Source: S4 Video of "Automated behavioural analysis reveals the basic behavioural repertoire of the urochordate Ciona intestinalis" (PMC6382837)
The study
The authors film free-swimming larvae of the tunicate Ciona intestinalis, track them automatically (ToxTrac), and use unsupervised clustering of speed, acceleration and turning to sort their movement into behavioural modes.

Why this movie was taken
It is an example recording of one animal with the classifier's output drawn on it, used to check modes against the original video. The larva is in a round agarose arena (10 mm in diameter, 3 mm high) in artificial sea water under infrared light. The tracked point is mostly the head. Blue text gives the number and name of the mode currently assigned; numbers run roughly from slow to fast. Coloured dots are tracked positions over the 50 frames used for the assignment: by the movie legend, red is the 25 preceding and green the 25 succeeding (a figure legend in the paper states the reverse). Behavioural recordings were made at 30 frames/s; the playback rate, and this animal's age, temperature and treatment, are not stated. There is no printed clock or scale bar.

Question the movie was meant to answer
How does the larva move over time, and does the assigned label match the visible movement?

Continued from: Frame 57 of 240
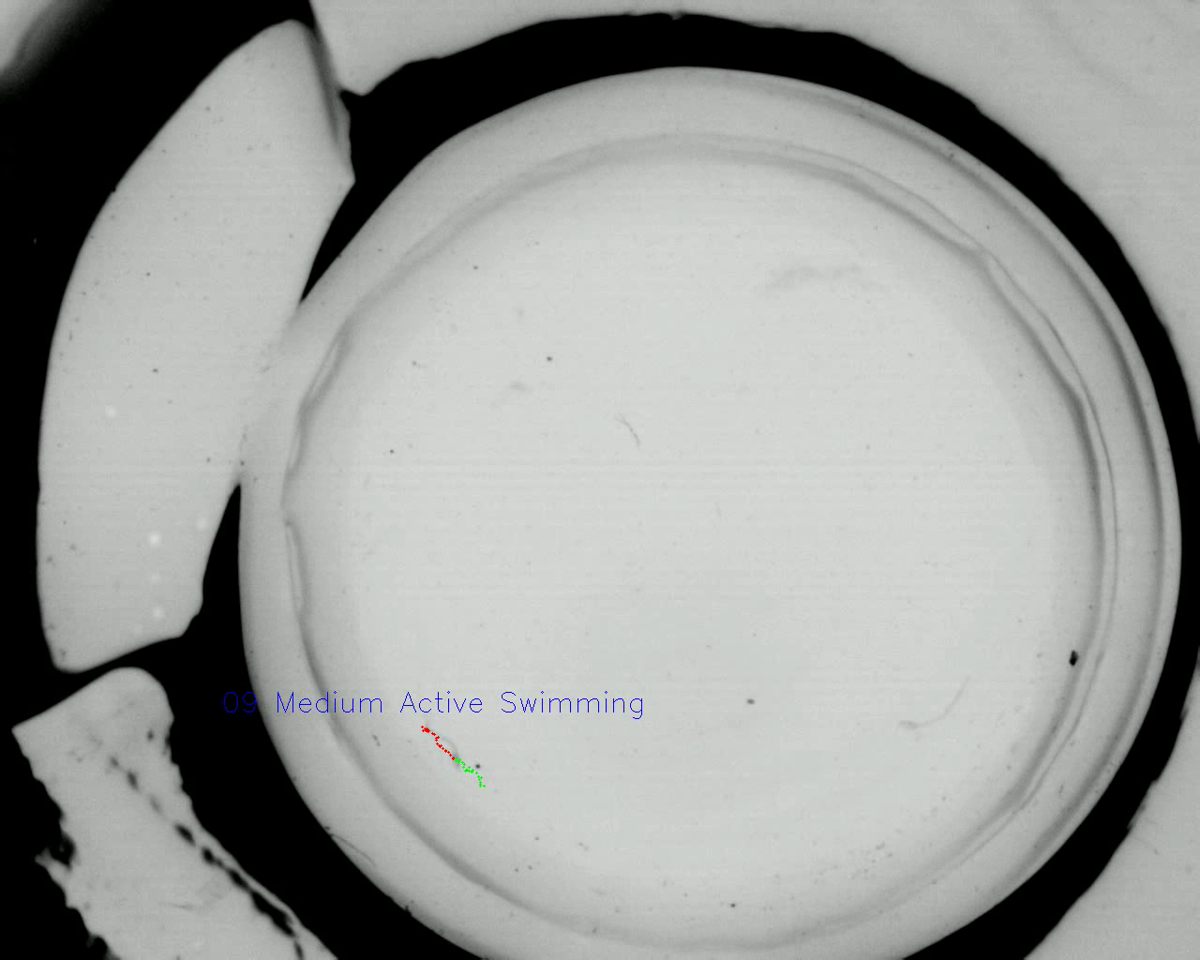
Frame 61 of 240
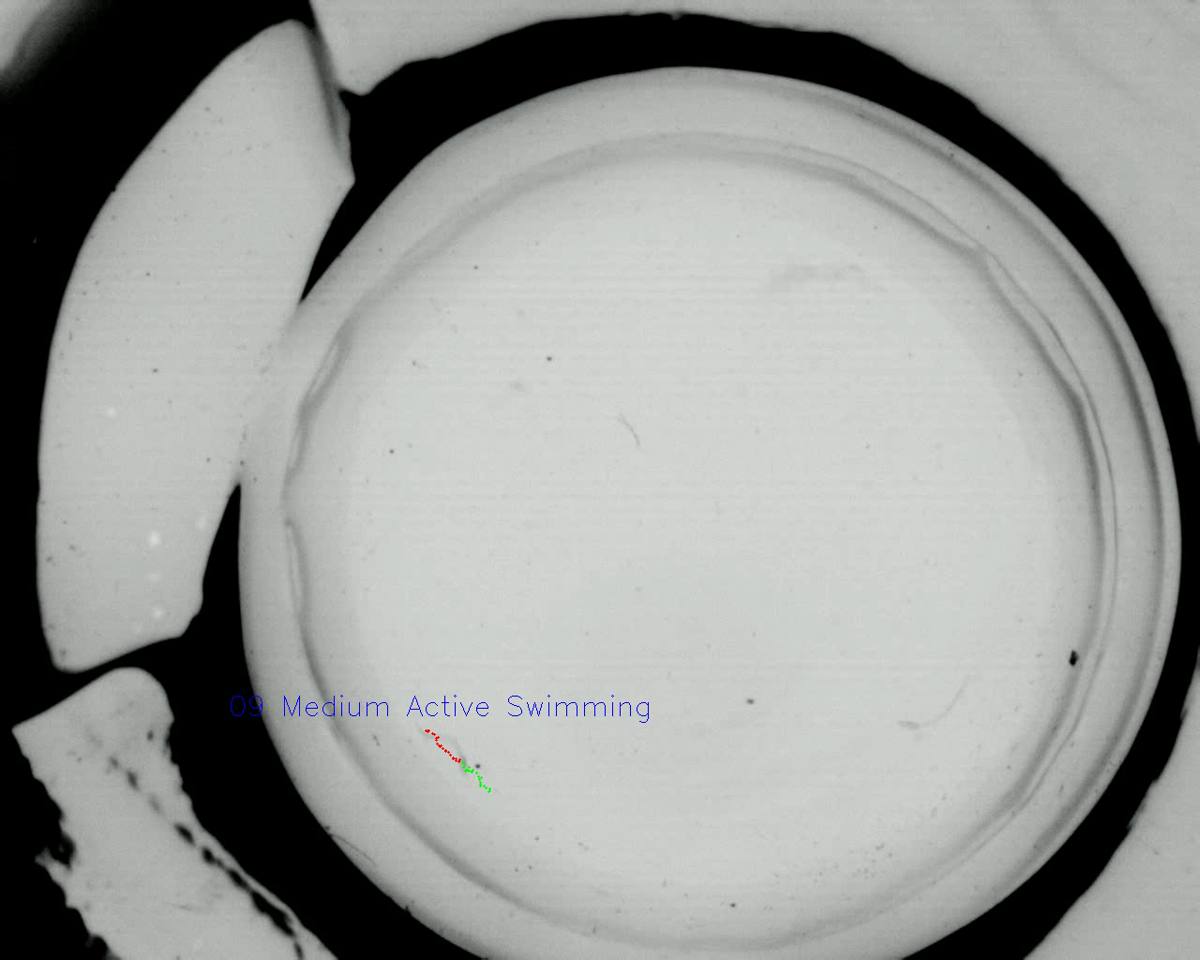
The larva keeps swimming, and side-to-side bending of its tail is now easier to make out. A faint bowed streak behind the head, about as long as the tail should be, lies on the arena-centre side at first, appears on the wall side late in the interval, and is back on the centre side one sample later. This fits the left and right muscle bands shortening in turn. A reversal between neighbouring samples suggests strokes lasting only tens of milliseconds at most, if the samples are 30 frames/s, but the beat rate remains unresolved.

The head gains about 0.1 mm, or roughly 0.8 mm/s. It first shifts toward the wall, undoing much of the centreward step noted before, then wavers sideways before moving forward again. That supports yaw or jitter over a real turn toward the centre, although the head is now nearing the stationary speck, which could disturb tracking. "Medium Active Swimming" still fits.

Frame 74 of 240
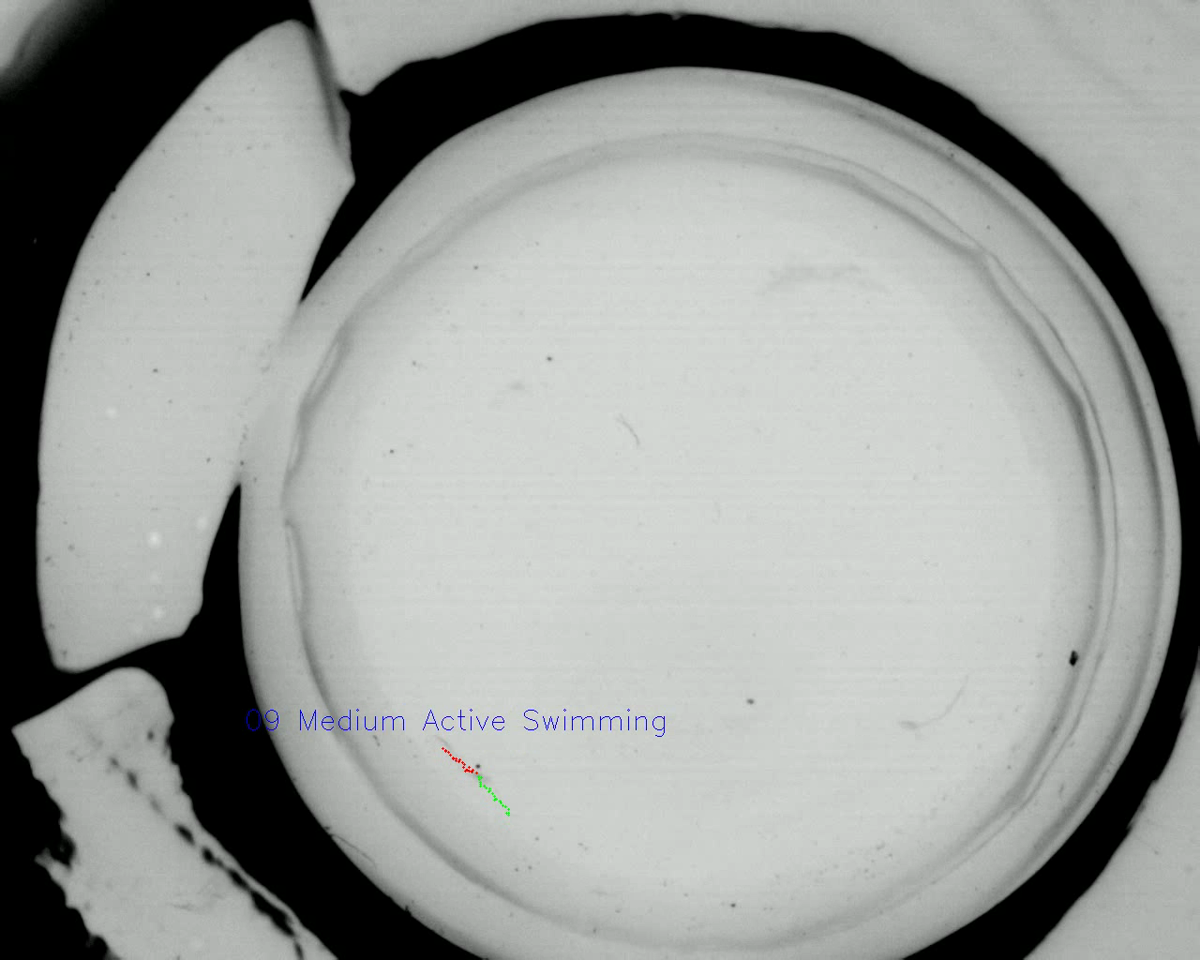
The larva keeps swimming, but its forward progress falters again and then recovers while its tail goes on bending, so the tail motor circuit has probably not switched off. Its head gains about 0.25 mm in all, or roughly 0.6 mm/s if these are consecutive 30 frames/s samples. It steps forward early, holds, and slips back by about 0.05 mm just as the tail curls widely toward the arena centre. It then recovers, shifts toward the centre, and holds again as the tail lies on the wall side, before moving clearly ahead along the wall at the end.

The wide curl and its later reversal fit strong contraction of first one muscle band and then the other, with the head recoiling against the stroke. However, the slow phase coincides with the head passing the stationary speck, so the tracker may have been pulled toward it; a real pause is less certain here than in the earlier lull. The positions ahead are straighter and more even, predicting about 0.75 mm/s on a heading turned slightly toward the wall. This supports continued moderate propulsion, and "Medium Active Swimming" still fits.

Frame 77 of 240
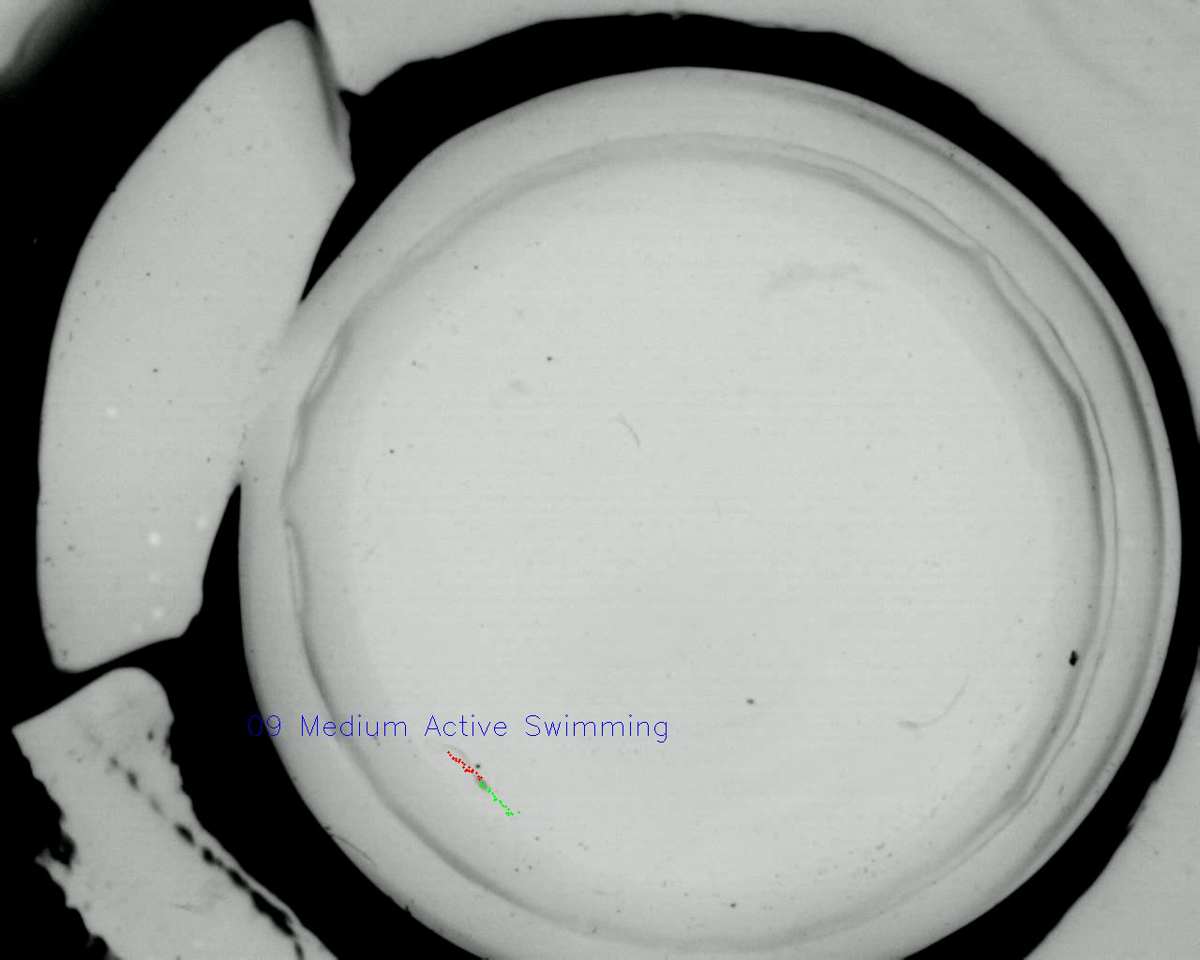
The larva moves past the speck, with its tail muscles probably still being driven, so the earlier falter was not the start of a stop. Its head gains about 0.07 mm, or roughly 0.65 mm/s if these are consecutive 30 frames/s samples. The first step runs along the wall; the next two point steeply toward it, more sharply than the upcoming positions as a whole predicted. The dark head is now distinct from the speck, so tracking error from the speck is a weaker concern here, though it still clouds the previous slow phase.

The faint tail bows toward the arena centre in the last two samples, just as the head goes the other way. That is what body yaw would give: stronger shortening of the muscle band on one side swings the tail to that side and the head to the opposite one. Strokes could alternate between samples, so it does not show a sustained steering bias. "Medium Active Swimming" still fits.

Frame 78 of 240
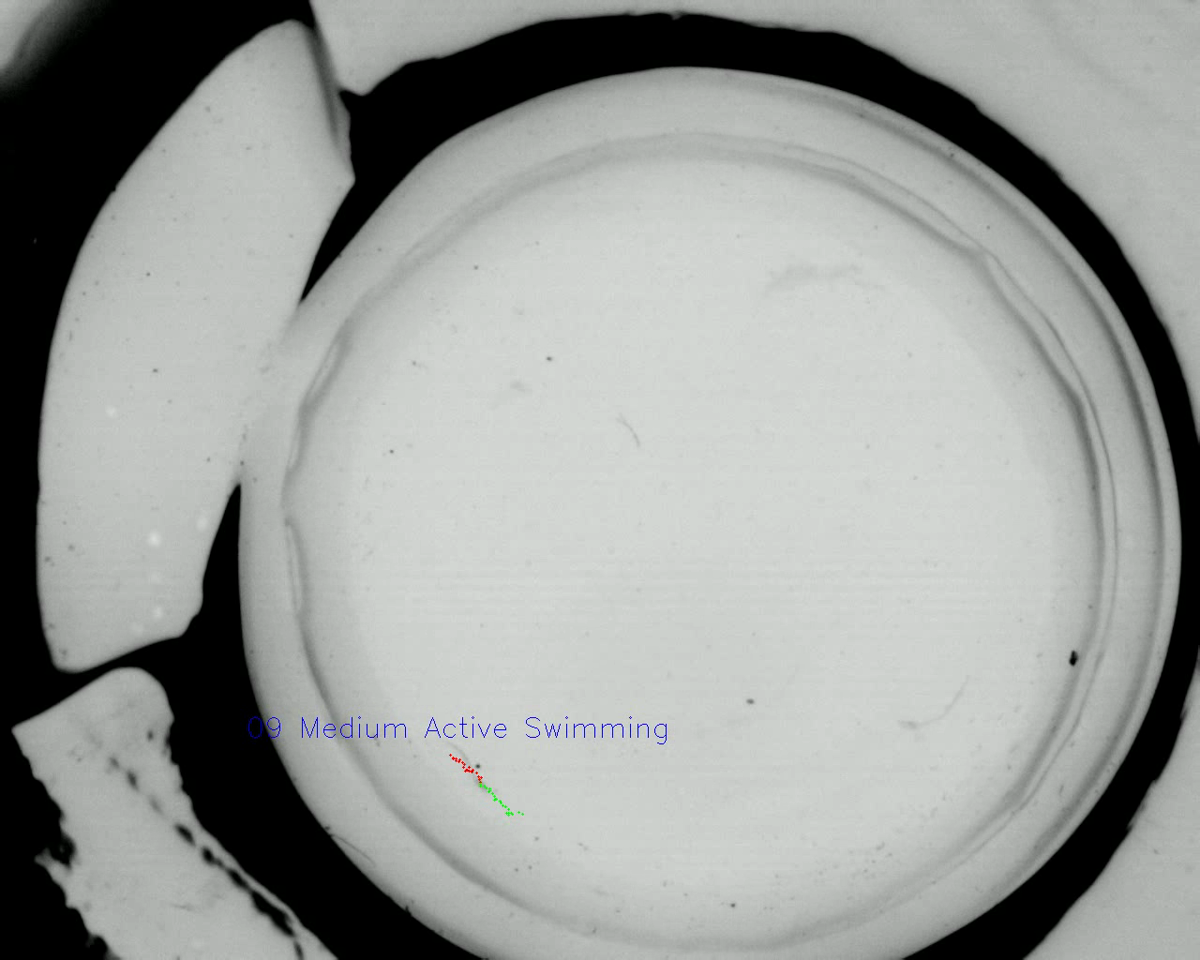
The larva is still swimming, but one sample adds little: its head moves only about 0.03 mm onto the next predicted position, no more than tracking jitter. That is compatible with continued moderate thrust, but cannot show whether the tail muscles were driven harder or more weakly.

The faint tail remains on the arena-centre side of the path, as in the preceding samples. This could be a bend held by stronger shortening on one side, or rapid strokes caught repeatedly at a similar phase, so it does not yet separate steering from ordinary alternation.

The furthest upcoming positions now turn away from the wall, hinting that the wallward tilt will be short. A change in left-right muscle balance could redirect the larva, as could body roll or one large head yaw. The turn has not happened yet, and "Medium Active Swimming" still fits.

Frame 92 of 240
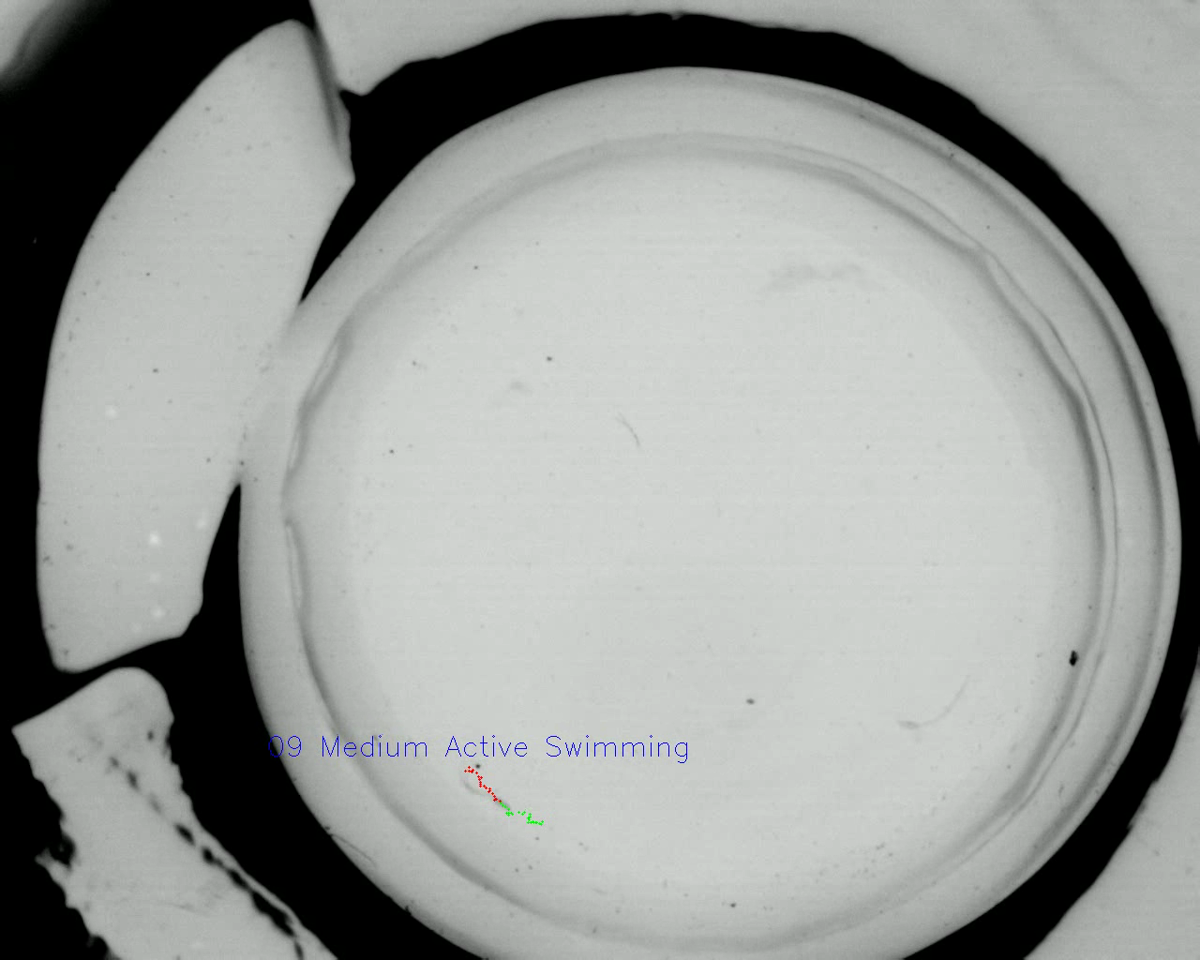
The larva keeps swimming, and its tail is caught repeatedly on both sides, so the two muscle bands are probably still alternating. The faint tail starts on the arena-centre side and bows clearly on the wall side at least three times later, with returns toward the centre between. The clearest wall-side bow comes at the end, as a curved streak behind the head. This weakens the idea of a bend held toward the centre, although the sampling still cannot give the beat rate.

The head gains about 0.35 mm, or roughly 0.75 mm/s if these are consecutive 30 frames/s samples, matching the pace predicted after the speck. Progress comes as short advances separated by near-holds and small slips back. Since the speck is now behind, it cannot easily explain these; uneven thrust, head yaw or tracking jitter could.

Over the whole stretch the course runs parallel to the wall, so the wallward tilt seen before was brief. The predicted turn lies just ahead: the next positions veer away from the wall without losing much net speed, suggesting steering rather than stopping. "Medium Active Swimming" still fits.

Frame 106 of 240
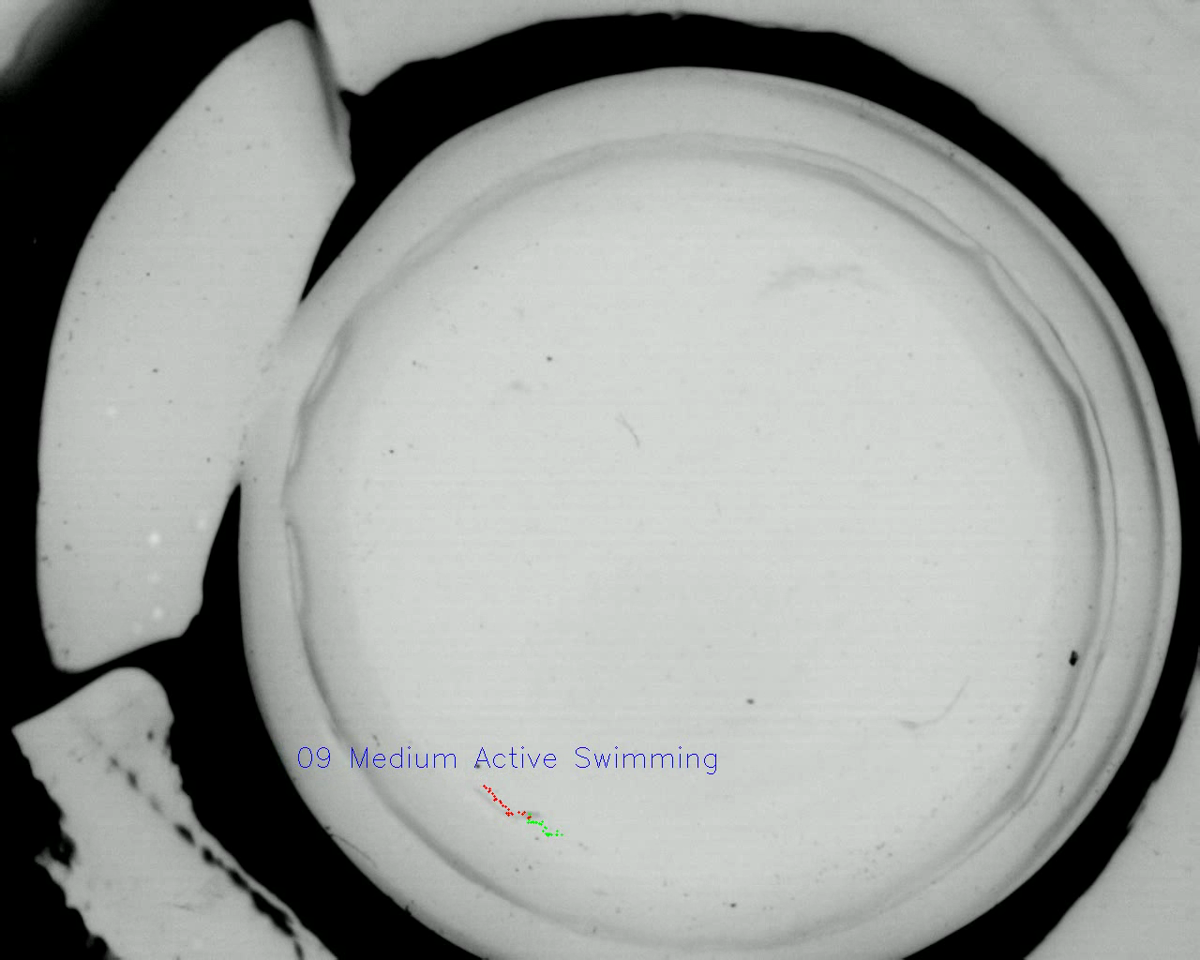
The larva steers away from the wall without stopping, so its tail muscles probably keep driving thrust while the swimming direction is adjusted. Its head gains nearly 0.4 mm, or roughly 0.8 mm/s if these are consecutive 30 frames/s samples. It first heads somewhat toward the wall, then swings by roughly 45 degrees, carrying out the turn that the upcoming positions predicted, and moves at near 1 mm/s on the new heading. The last shift is small and toward the arena centre, no larger than head yaw or tracking jitter.

The faint tail is on the arena-centre side just before the turn. It then bows strongly to the wall side for about five samples as the head moves away from the wall. Opposite swings of head and tail fit a strong bend to one side as the turning stroke, with alternation probably continuing, but the wall-side position could also reflect the reoriented body, with the tail trailing outside the old path. Unequal left-right contraction, body roll or flow near the wall could cause the turn; sensory control is not shown.

The positions ahead run nearly parallel to the wall, suggesting a short course correction. "Medium Active Swimming" still fits, since thrust was kept up through the turn.

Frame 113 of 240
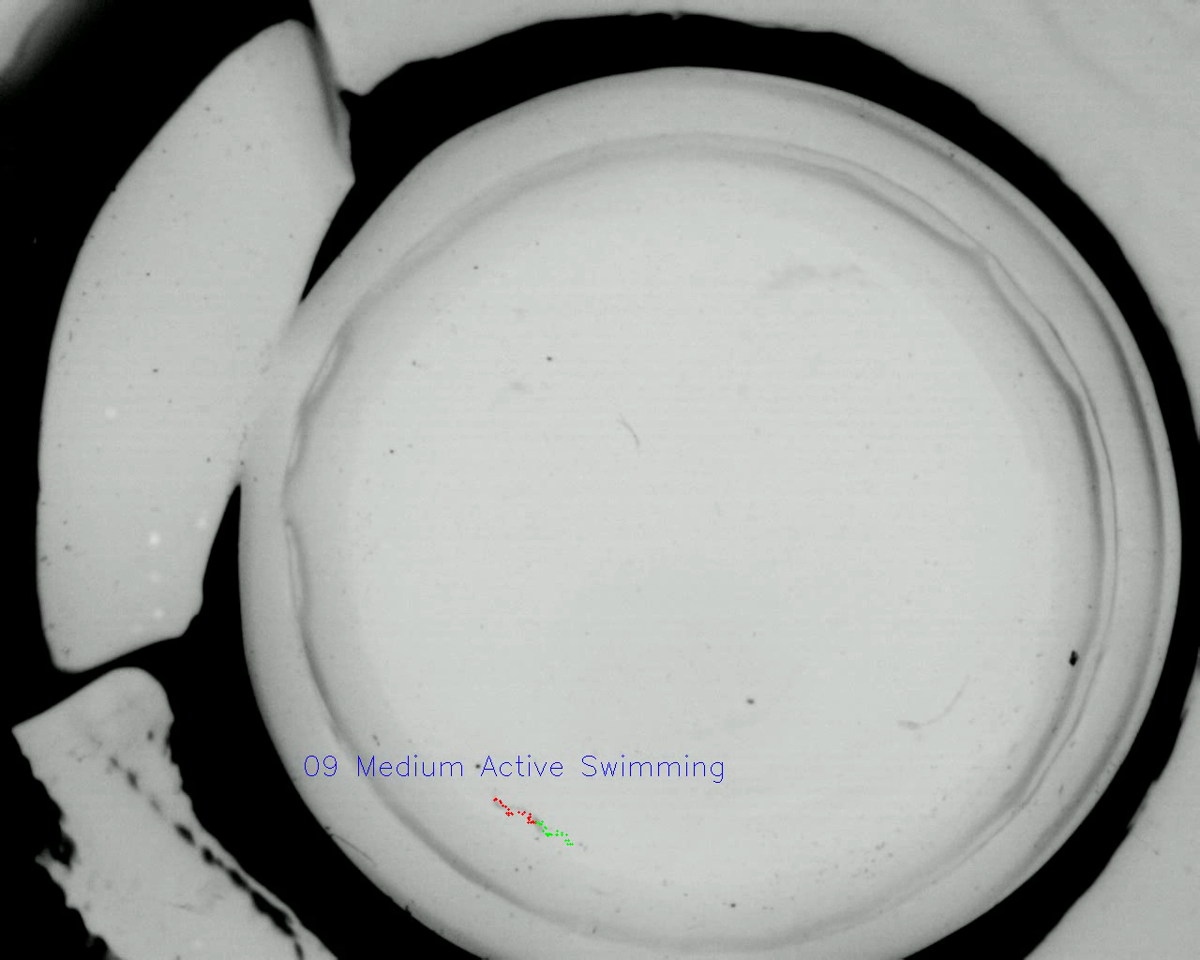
The larva keeps swimming after its turn, but more of its motion goes sideways, so its net pace drops without the tail motor circuit appearing to stop. Its head gains only about 0.12 mm, or roughly 0.5 mm/s if these are consecutive 30 frames/s samples. It first shifts about 0.07 mm toward the wall, undoing the small centreward step that ended the turn, then nearly holds or slips back slightly before edging forward along the wall. The wallward shift is several times the tracker's finest step, and it comes as the tail crosses to the opposite side, so head yaw during a tail stroke explains it better than tracking error.

The faint tail begins on the wall side, then bows toward the arena centre early and again midway, when the head slips back. That weakens the idea that the tail simply trailed outside the old path after the turn, and supports continued left-right bending.

The positions ahead run almost parallel to the wall at a similarly reduced pace. This favours a brief course correction followed by somewhat weaker net thrust, and "Medium Active Swimming" remains reasonable.

